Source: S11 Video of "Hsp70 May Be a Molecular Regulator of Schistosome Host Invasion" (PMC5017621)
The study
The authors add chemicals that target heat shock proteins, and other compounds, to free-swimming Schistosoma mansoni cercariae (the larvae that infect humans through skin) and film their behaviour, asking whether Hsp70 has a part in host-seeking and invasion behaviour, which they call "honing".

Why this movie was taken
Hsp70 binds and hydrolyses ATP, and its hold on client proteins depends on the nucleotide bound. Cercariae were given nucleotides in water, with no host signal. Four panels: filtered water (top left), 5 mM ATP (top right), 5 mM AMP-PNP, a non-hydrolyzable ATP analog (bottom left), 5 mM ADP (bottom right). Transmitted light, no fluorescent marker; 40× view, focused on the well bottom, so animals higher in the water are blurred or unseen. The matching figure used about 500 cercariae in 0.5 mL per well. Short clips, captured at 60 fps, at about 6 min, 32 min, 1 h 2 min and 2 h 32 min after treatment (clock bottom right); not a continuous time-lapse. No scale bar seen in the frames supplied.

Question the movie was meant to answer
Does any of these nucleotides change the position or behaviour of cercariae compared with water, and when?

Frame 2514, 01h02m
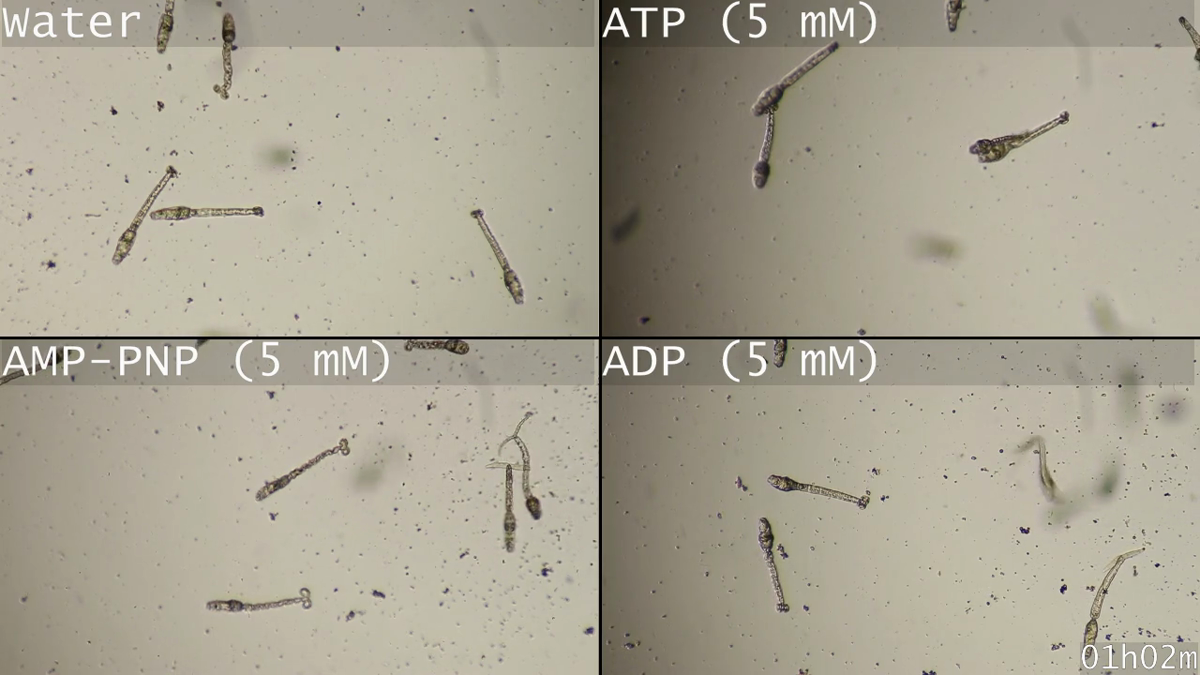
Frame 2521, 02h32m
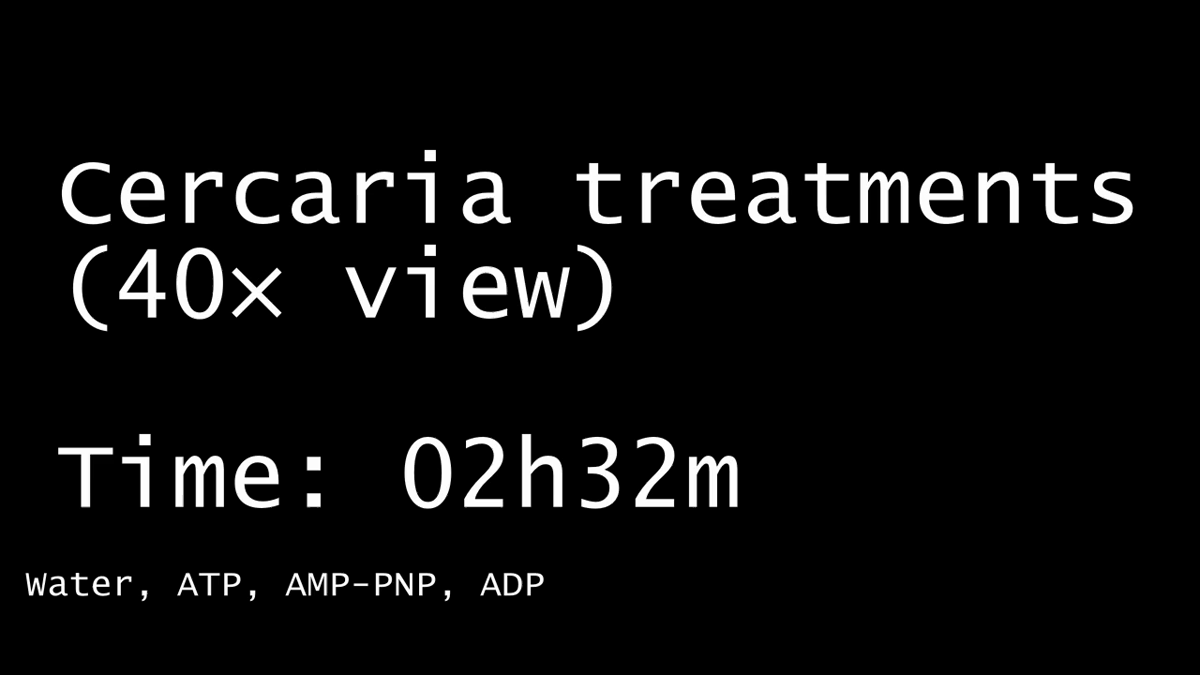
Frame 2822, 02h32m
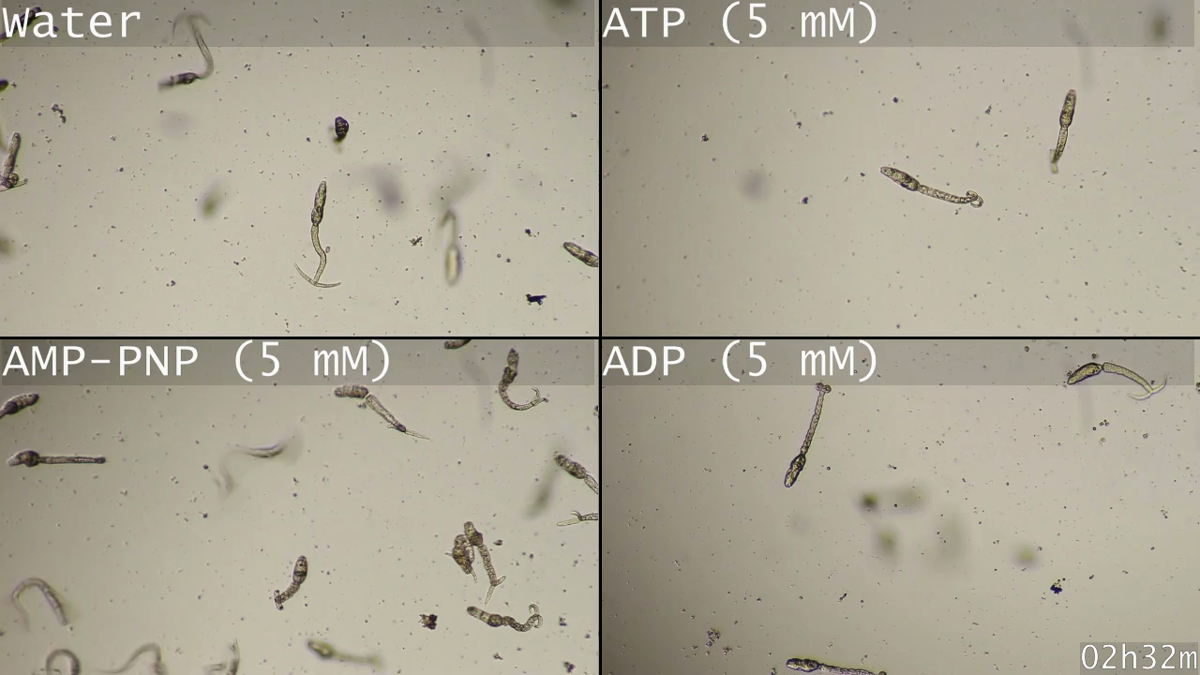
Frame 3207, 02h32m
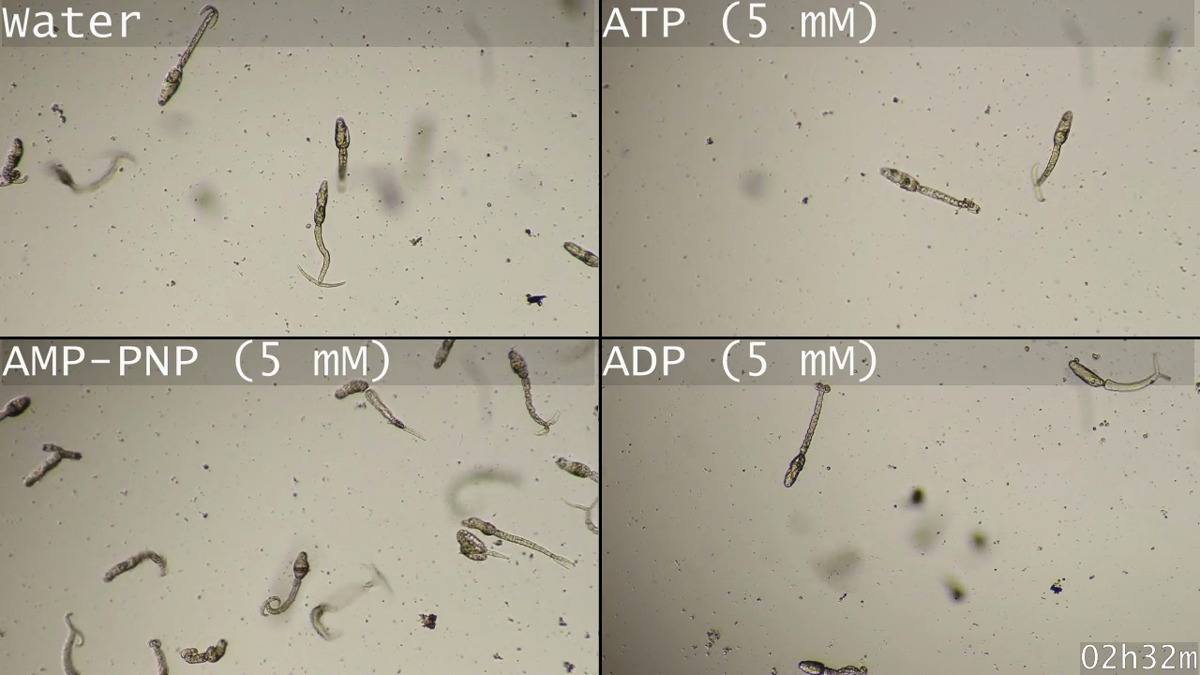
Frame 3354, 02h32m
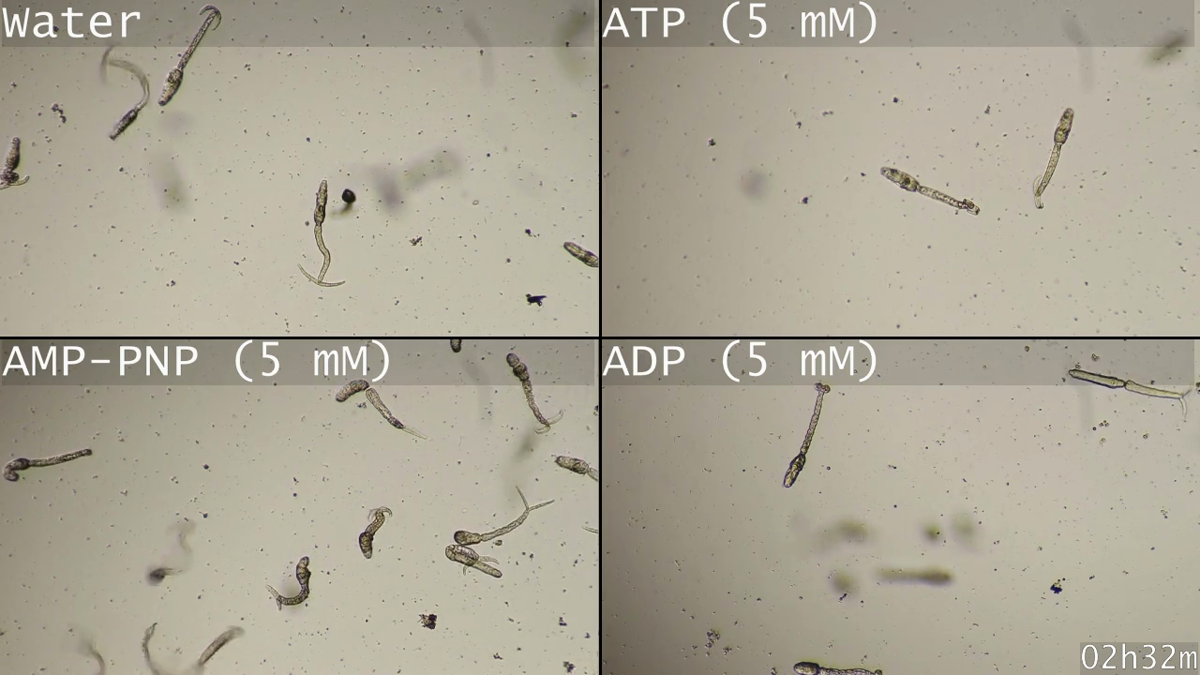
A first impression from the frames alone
AMP-PNP larvae are crowded low yet highly active: movement starts repeatedly but rarely becomes departure. Seen: about ten sharp larvae lie near the bottom. Many shorten, coil or lash with little net travel, while ATP and ADP bottom larvae are few and mostly quiet. Water also has landings and departures. Swimmers still pass over AMP-PNP, so this is not paralysis. Inference: the analog may keep triggering contraction or attachment-type behaviour while release from the bottom fails, a state distinct from both rest and invasion because no clearly resolved larva loses its tail. Crowding alone is weak evidence, since the notes report control fields with two to about a dozen sharp larvae. The combination of high activity and low departure is the stronger signal.

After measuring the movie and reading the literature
ATP-analog larvae are restless, not shown stuck
In the one well filmed, schistosome larvae given a non-hydrolysable ATP analog gathered near the bottom and moved more than larvae in ATP, ADP or water, but nothing shows that they fail to leave, so the scene is best read as the host-seeking behaviour the authors already reported.

A cercaria that meets skin stops cruising, settles, grips and explores with its tail still lashing, and only later drops the tail. The first reader saw crowded, restless larvae in the AMP-PNP well at 2 h 32 min and proposed that they keep starting to move but cannot leave.

That second half is not supported. The decisive test, departures per bout in tracked larvae, was not run. As a proxy, 21 of 31 active AMP-PNP objects still held their place 3 s later. Water gave 10 of 11 in this clip, 22 of 26 in the denser 2 h clip of S1, and 49 of 70 over all S1 water clips. AMP-PNP is within the water range: neither failed release nor extra departure is shown. By eye, about 8 of about 12 bodies stay put while tails lash, and at least 3 relocate.

The restlessness is real in 1 of 1 AMP-PNP wells. At this clock it has 8.4 larva-sized sharp objects per frame, 67% active, against 5.1 and 37% in water and 2.0 each in ATP (28%) and ADP (0%). Change inside the sharp area was highest in AMP-PNP at 4 of 4 clocks. Crowding was highest at only 1 of 4, and water larvae also accumulate with time.

PES at 10 min in S3 looks the same: low, bent, lashing, tails on, and is just as restless. But two control panels reach 63-70% active, and the stay measure does not separate inducers from controls. The likeness to honing rests on look and activity. Tail retention is uninformative, because 115-7c larvae hone by 2 h and most lose tails by 22 h, while this movie ends at 2 h 32 min.

The source already says that AMP-PNP induced honing within 2 h 30 min and that ATP and ADP did not; Fig 6 is this same field. It gives no activity or departure numbers in the passages read.

Cause is untested. No buffer, pH or salt control was found, and the analog may carry a different counter-ion (from memory). A receptor left on by a nucleotide that cannot be cleared, and the authors' Hsp70 model, also remain. One larva had a swollen tail, a hint of stress.

One weak lead remains: at 32 min every larva-sized AMP-PNP object was active although few were low, so movement may precede settling. With about two larvae per frame and one well, this is a suggestion for replicates, not a finding.

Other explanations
Descriptions of the behaviour:
1) Failed-release state (first reader). Needs departures per bout below density-matched water; not measured directly, and the proxy shows no reduction (68% stay against 70% pooled S1 water, 85% in the denser 2 h S1 clip). About 7%.
2) Well, field or density variation: n=1, chosen field, control panels range 0.00-0.70 active and about 0-12 larva-sized objects per frame. Against: AMP-PNP was the most active at 4/4 clocks, including when only about 2 larvae were low. About 20%.
3) Irritation or mild damage rather than honing: one larva with a swollen tail, 1 of about 12; others look intact. About 18%.
Causes, all untested and not exclusive:
a) Counter-ion, pH or chelation by 5 mM nucleotide: no buffer, pH or salt control found in the passages read. From memory, unchecked, the analog is often a lithium salt and the others sodium salts.
b) Surface nucleotide receptor kept on because the analog resists ectoenzymes: later stages cleave ATP and ADP; nothing found for cercariae.
c) Hsp70 client release (authors): needs entry of a charged nucleotide; not tested by this movie.

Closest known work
PMC5017621 (source, opened) is the nearest: same well, same conclusion that AMP-PNP induces honing. Left as new: only activity numbers and a possible earlier onset.
PMC9495596 (opened, passages only): added neuropeptides change active behaviour of S. mansoni cercariae without increased tail shedding; same kind of effect, different compounds, tracked.
PMC3970803 (opened, passages only): schistosome ecto-apyrase cleaves ATP and ADP; no cercarial behaviour.
PMC4055629 and PMC5071895 (abstracts only): PKC/ERK in adult movement and attachment, and in early somules; no nucleotides.
Searches on nucleotides, P2X, and lithium returned no other AMP-PNP test on cercariae.

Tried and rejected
Low departure as a distinct state: no support from the 3 s stay proxy. My own stronger reading, that AMP-PNP larvae leave more often than water larvae, was dropped: pooled S1 water is 49/70, the same. Using the stay value as a match to PES was also dropped, because inducers range from 5/9 to 22/24 and overlap controls. Splice or repeated-frame artefact: none. Debris in the mask: repeated with a 700 px floor, ranking at 2 h 32 min held. The measure finds a visible active case (S3 PES 10 min, 1.00) and a quiet one (S2 DMSO 10 min, 0.00). Detached tails in AMP-PNP: none seen. First script gave no output. Playback speed of the files was not verified, so seconds assume 60 fps.

